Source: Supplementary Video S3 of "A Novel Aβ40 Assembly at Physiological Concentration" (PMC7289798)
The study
The authors add fluorescently labelled amyloid-β 1-40 peptide (Aβ), linked to Alzheimer's disease, to model lipid membranes on glass and image how it binds and aggregates. There are no cells.

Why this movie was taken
The membrane here is DLPC, a lipid with short 12-carbon chains, mixed with cholesterol (molar ratio 85:15) to test the effect of membrane fluidity. Lipid vesicles were left to collapse onto the glass before Aβ was added. The Aβ carries HiLyte Fluor 647; the lipid is not described as labelled, so brightness reports peptide at or near the surface. Single greyscale panel, TIRF microscopy (only a thin layer next to the glass is lit). The series covers 24 h; the methods give one image every 2 h, which fits the 13 frames, but no clock is printed. The Aβ concentration is not stated for this movie (the study used 1, 10 or 100 nM). Scale bar 10 µm.

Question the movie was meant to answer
How is Aβ distributed on the cholesterol-containing membrane, and does its pattern change over a day?

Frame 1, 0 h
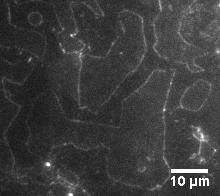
Aβ1-40 already sits unevenly on this membrane in the first image, concentrated along thin contours rather than spread over the surface. The system has only peptide, lipid and glass. When vesicles rupture on glass they usually leave flat bilayer patches, whose rims expose or tightly curve the lipid packing that the flat interior hides. Aβ is amphipathic, with a hydrophobic C-terminal half, and can bind membranes as monomers or oligomers. In other work, membranes can concentrate it and speed its assembly into β-sheet aggregates. DLPC's short chains make a thin, fluid bilayer, and cholesterol generally tightens such packing; the experiment asks where Aβ settles on this mixture and whether it reorganises over a day.

Here the peptide traces closed loops about 4 to 8 µm across and longer, angular outlines tens of micrometres long, with only faint signal between them. Closed, vesicle-scale outlines suggest that Aβ is decorating patch edges, although the lipid is unlabelled, and seams between patches or fibrils lying on the surface could also give lines this thin. Beads along the contours and a few bright branched clumps hold more peptide, probably as aggregates or on crumpled, incompletely flattened lipid. Binding evidently preceded this image; growth cannot yet be judged.

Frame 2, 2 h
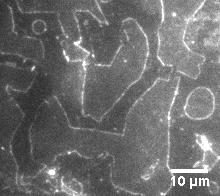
Over these two hours the Aβ pattern becomes much brighter but is hardly redistributed. Contours, patch faces and the dim corridors between them all gain by nearly the same factor, about 1.9, and the branched clumps gain roughly as much or more. Continued binding from solution would brighten the surface, but binding mainly at occupied sites should raise the contours faster than the corridors. So uniform a rise could equally be a change in illumination or exposure; the lines are no narrower, so better focus alone does not explain it.

In the brighter image, outlines that were barely traceable stand out, and several broad areas glow above the darker corridors beside them, with contours at the boundary. That strengthens the patch-edge reading over free fibrils, the broad areas probably being bilayer that binds Aβ weakly across its face and more strongly at its rim.

The membrane itself appears mobile. The roughly 8 µm loop has changed from an angular oval to a nearly round outline and encloses somewhat more area, about 50 µm² against 43 µm², as a fluid edge under line tension could do while lipid spreads. Its inside is now a little brighter than its surroundings, like the faces of the larger areas, so it is more likely a small patch than a hole. The ragged lower end of the upper-right patch has also become a boxy lobe. Most long contours keep their corners, so those edges are probably pinned to the glass.

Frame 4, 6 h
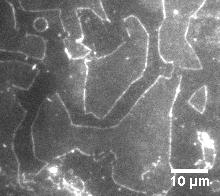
The lipid edges are shortening, releasing corners and pulling straight between the points that still hold, and Aβ goes with them. By 4 h a lobed patch end has rounded off, while two sharp notches elsewhere have filled in as membrane apparently spread into them. Protrusions withdrawing and notches closing is what line tension on a fluid edge would do. By 6 h the lobed end has become a taut, straight-sided point.

The 8 µm loop stayed round through 4 h, then became a triangle with about 40% of its area, from roughly 50 to 20 µm², probably after slipping free and catching on three pinning sites. Its interior stays brighter than the surroundings, as in the larger patches, so it is more likely a patch that has shrunk than a hole that has closed; where its lipid went is not visible.

No peptide track marks the abandoned positions, so Aβ either travels with the edge or unbinds and rebinds quickly; rigid fibrils become less likely. The earlier idea of pinned corners needs refining: some pins yield within hours, though most long contours still hold.

Compact Aβ-rich structures change too. A short bright segment near the left margin has gone by 6 h, and the curled lower end of the beaded cluster in the large right-hand patch opens into a hook, as a flexible lipid fold or tubule carrying peptide might.

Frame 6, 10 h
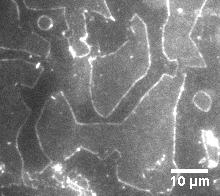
The Aβ-lined edges go on relaxing, one pinning point at a time. By 8 h the small triangular loop has let go at two corners and rounded into an oval, keeping only its lowest corner, and it changes little by 10 h. Over the same step the right shoulder of the central patch's upper lobe slips inward by about 1.5 µm. The large central patch holds its stepped lower corner through 8 h, then has a smooth curve there by 10 h. The pointed rim beside the bright upper knot rounds off in those two hours, and the large lower patch releases its bottom left corner next to the lower bright clump. Long pauses followed by slips suggest line tension working against scattered pins. The pinned state is not simply decaying, because the central patch's upper lobe has acquired a sharp tip and a new shoulder.

The loop encloses slightly less area as an oval, about 17 µm² against 20 µm², so its large loss came in the earlier slip and the patch is now nearly stable.

Aβ still follows the reshaped edges, which fits loosely associated peptide on fluid lipid. The bright clumps and short rods keep their places and gain a little signal, so they are probably stable aggregates or crumpled lipid. The hooked arm of the beaded cluster, in contrast, breaks into a short arm and a separate bead. Most of the long rims I compared are 10 to 25% brighter over these four hours, so edge binding is slowing but has probably not stopped.

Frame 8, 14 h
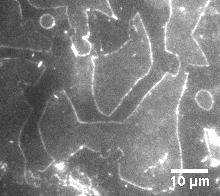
The fluid edges keep shortening as individual pins fail, with Aβ still following them. By 12 h the upper-right patch has withdrawn the rounded lobe at its lower end to a new sharp corner. The shoulder that the central patch had gained on its upper lobe smooths away, so that pin was temporary, but the tip above it holds, and by 14 h the lobe has narrowed to a sharp point. Between 12 and 14 h the long rim facing the right-hand bright clump releases its lower corner and moves about 1.3 µm outward; the weak face signal fills the gained strip, supporting the view that bilayer lies on that side. The small loop rounds its last corner with little change in size.

Not every contour lasts. Near the left margin, thin outlines lose part of their line signal and the small rounded outline there frays. Peptide unbinding, lipid loss or a rim breaking up could each do this.

Aβ clumps are not all static. The beaded cluster inside the large right-hand patch gains about a quarter in signal from 10 to 14 h and has a nearly continuous arm by 14 h. Added peptide, beads joining, or material settling closer to the glass could each explain this; the cluster's shape alone does not show fibrils.

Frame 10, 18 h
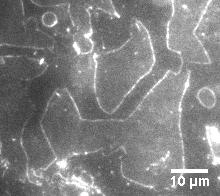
The membrane edges keep pulling taut as individual pins give way. Between 14 and 16 h the pointed notch in the lower rim, beside the bright clump, collapses by about 2 µm. The two Aβ beads on that stretch shift with it and then hold to 18 h, so even compact peptide, not just the diffuse edge layer, probably rides on the lipid boundary. The left rim of the same patch turns from a smooth bulge into two straight segments meeting at a sharper corner, its lower part withdrawing by a little under 1 µm. Membrane withdraws here while filling the notch nearby, consistent with lipid flowing within one fluid patch, though its total area was not measured.

The central patch's sharp upper tip shortens by about 2 µm by 16 h. By 18 h it is a rounded shoulder ending at the short rod, which may be a pinning site.

Near the left margin, a small patch below the bright rod lets go of its lower corner by 16 h and now has a smooth curved rim. The angular outline beneath it has almost lost its Aβ line, so peptide does not stay on every edge.

Both small loops are almost unchanged, and most contours show no clear brightening. The beaded cluster inside the right-hand patch keeps the signal it had at 14 h to within a few percent, so its earlier gain lasted but did not continue.

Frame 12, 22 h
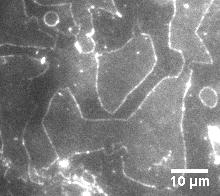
The central patch's upper rim has slipped off its anchor. Between 18 and 20 h it shortens by about 3.5 µm and rounds into a blunt shoulder, then barely changes by 22 h, so one pin probably failed and the edge caught again lower down. The short rod, suggested earlier as a pinning site, is no longer at its old position. A similar bright segment now ends the withdrawn rim, so the rod probably travelled with it. Faint peptide remains where the tip had been. Part of it continues a faint line that already lay beside the tip, but some lies where the rod was, so most Aβ follows the lipid while a little seems to stay on the glass or on residual membrane.

The large lower patch yields later. The step in its upper rim softens by 20 h and by 22 h has withdrawn about 1.5 µm into a flat shelf.

Both isolated loops and the beaded cluster are almost unchanged, and the contours brighten little or not at all, consistent with redistribution of bound Aβ by lipid movement rather than fibril growth.

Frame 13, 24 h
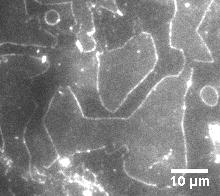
The fluid patches are nearly at rest by 24 h. The main local change is in the central patch's withdrawn upper rim: the break in its Aβ line narrows from about 2 µm to 1 µm as the bright right-hand part reaches back toward the left, while the faint residue above it persists. The lower patch's left corner, its new flat shelf and the long rims all hold to within about 0.3 µm, so the remaining pins balance line tension over this interval. Both isolated loops hold as well. Only the frayed outline near the left margin still looks irregular.

In the beaded cluster, the arm now appears to reach the bead that had stood just beyond its end. Its overall span stays near 8.5 µm, which suggests bridging or rearrangement of existing material rather than elongation.

Over the day, then, Aβ stays concentrated along probable bilayer edges, with weaker signal across their faces. The pattern changes shape mainly because lipid moves, though most long rims also gain signal slowly and some outlines at the left margin lose theirs. No spreading fibril network appears, although TIRF cannot exclude small oligomers or short fibrils.

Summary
Aβ binds this DLPC-cholesterol surface most strongly along thin lines that probably mark bilayer patch edges, where lipid packing is exposed or strained. It binds weakly across the patch faces. The lines are already present at 0 h. Between 0 and 2 h everything brightens by nearly the same factor, about 1.9, so binding cannot be told from a change in illumination or exposure. From 6 to 24 h five of seven long rims gain a further 30% or more over their surroundings and two do not, so slow edge binding probably continues. Near the left margin some thin outlines lose their signal instead. The clump at the right margin fills in by about 8 h, but it is saturated and cut by the field edge, so later growth cannot be judged.

Most later change looks like lipid movement. Edges under line tension pull taut, stick at pins on the glass and slip, carrying most of the Aβ. The larger isolated loop goes from about 50 µm² and round to a 20 µm² triangle by 6 h, then to a stable oval of 17 µm²; its interior is brighter than its surroundings, so it is probably a small patch. The central patch loses its upper tip between 14 and 24 h. Long rims mostly hold. No spreading fibril network appears, though small oligomers or short fibrils could go unseen.

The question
The movie answers the question partly. The distribution is clear: at 0, 6, 14, 18 and 24 h Aβ concentrates along closed or angular contours, with weaker face signal and a few bright clumps, rods and beads. Over the day this pattern persists, while individual edges round off, shift, gain corners or fade; comparing 14, 18 and 24 h shows this best.

Calling the contours bilayer edges remains an inference because the lipid is unlabelled. The coordinated rounding and slipping support it over rigid fibrils. In the study's movie on DLPC without cholesterol (Video S2), Aβ loops enlarge and fragment, and dark, peptide-poor areas later lie among brighter faces, as holes would appear; here the isolated loops look like patches. One field from each cannot show that cholesterol makes the difference, and intensity alone cannot separate binding from aggregation.

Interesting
1. The central patch's upper tip retracts about 6 µm between 14 and 24 h, yet its other rims barely move, so no compensating spread is visible. The larger loop likewise loses about 60% of its area between 4 and 6 h. Lipid may detach, pack more tightly or stay behind as a faint residue. The retractions are certain, the lipid's fate is not. Labelled lipid with area measurements, or AFM, would test it.

2. Aβ follows moving edges, beads included, but leaves a little signal behind. Peptide probably slides with the rim or rapidly unbinds and rebinds. I am fairly confident that it follows, but not how. Bleaching short rim segments and washing out free peptide would distinguish these.

3. The beaded cluster inside the large lower patch keeps an overall span of roughly 7 to 9 µm, but its curled lower end opens into a hook by 4 h, breaks by 10 h and straightens into an arm by 16 h. It may be peptide coating a flexible lipid fold or tubule, or a chain of small aggregates; confidence is low. A β-sheet dye, labelled lipid and super-resolution imaging would help.

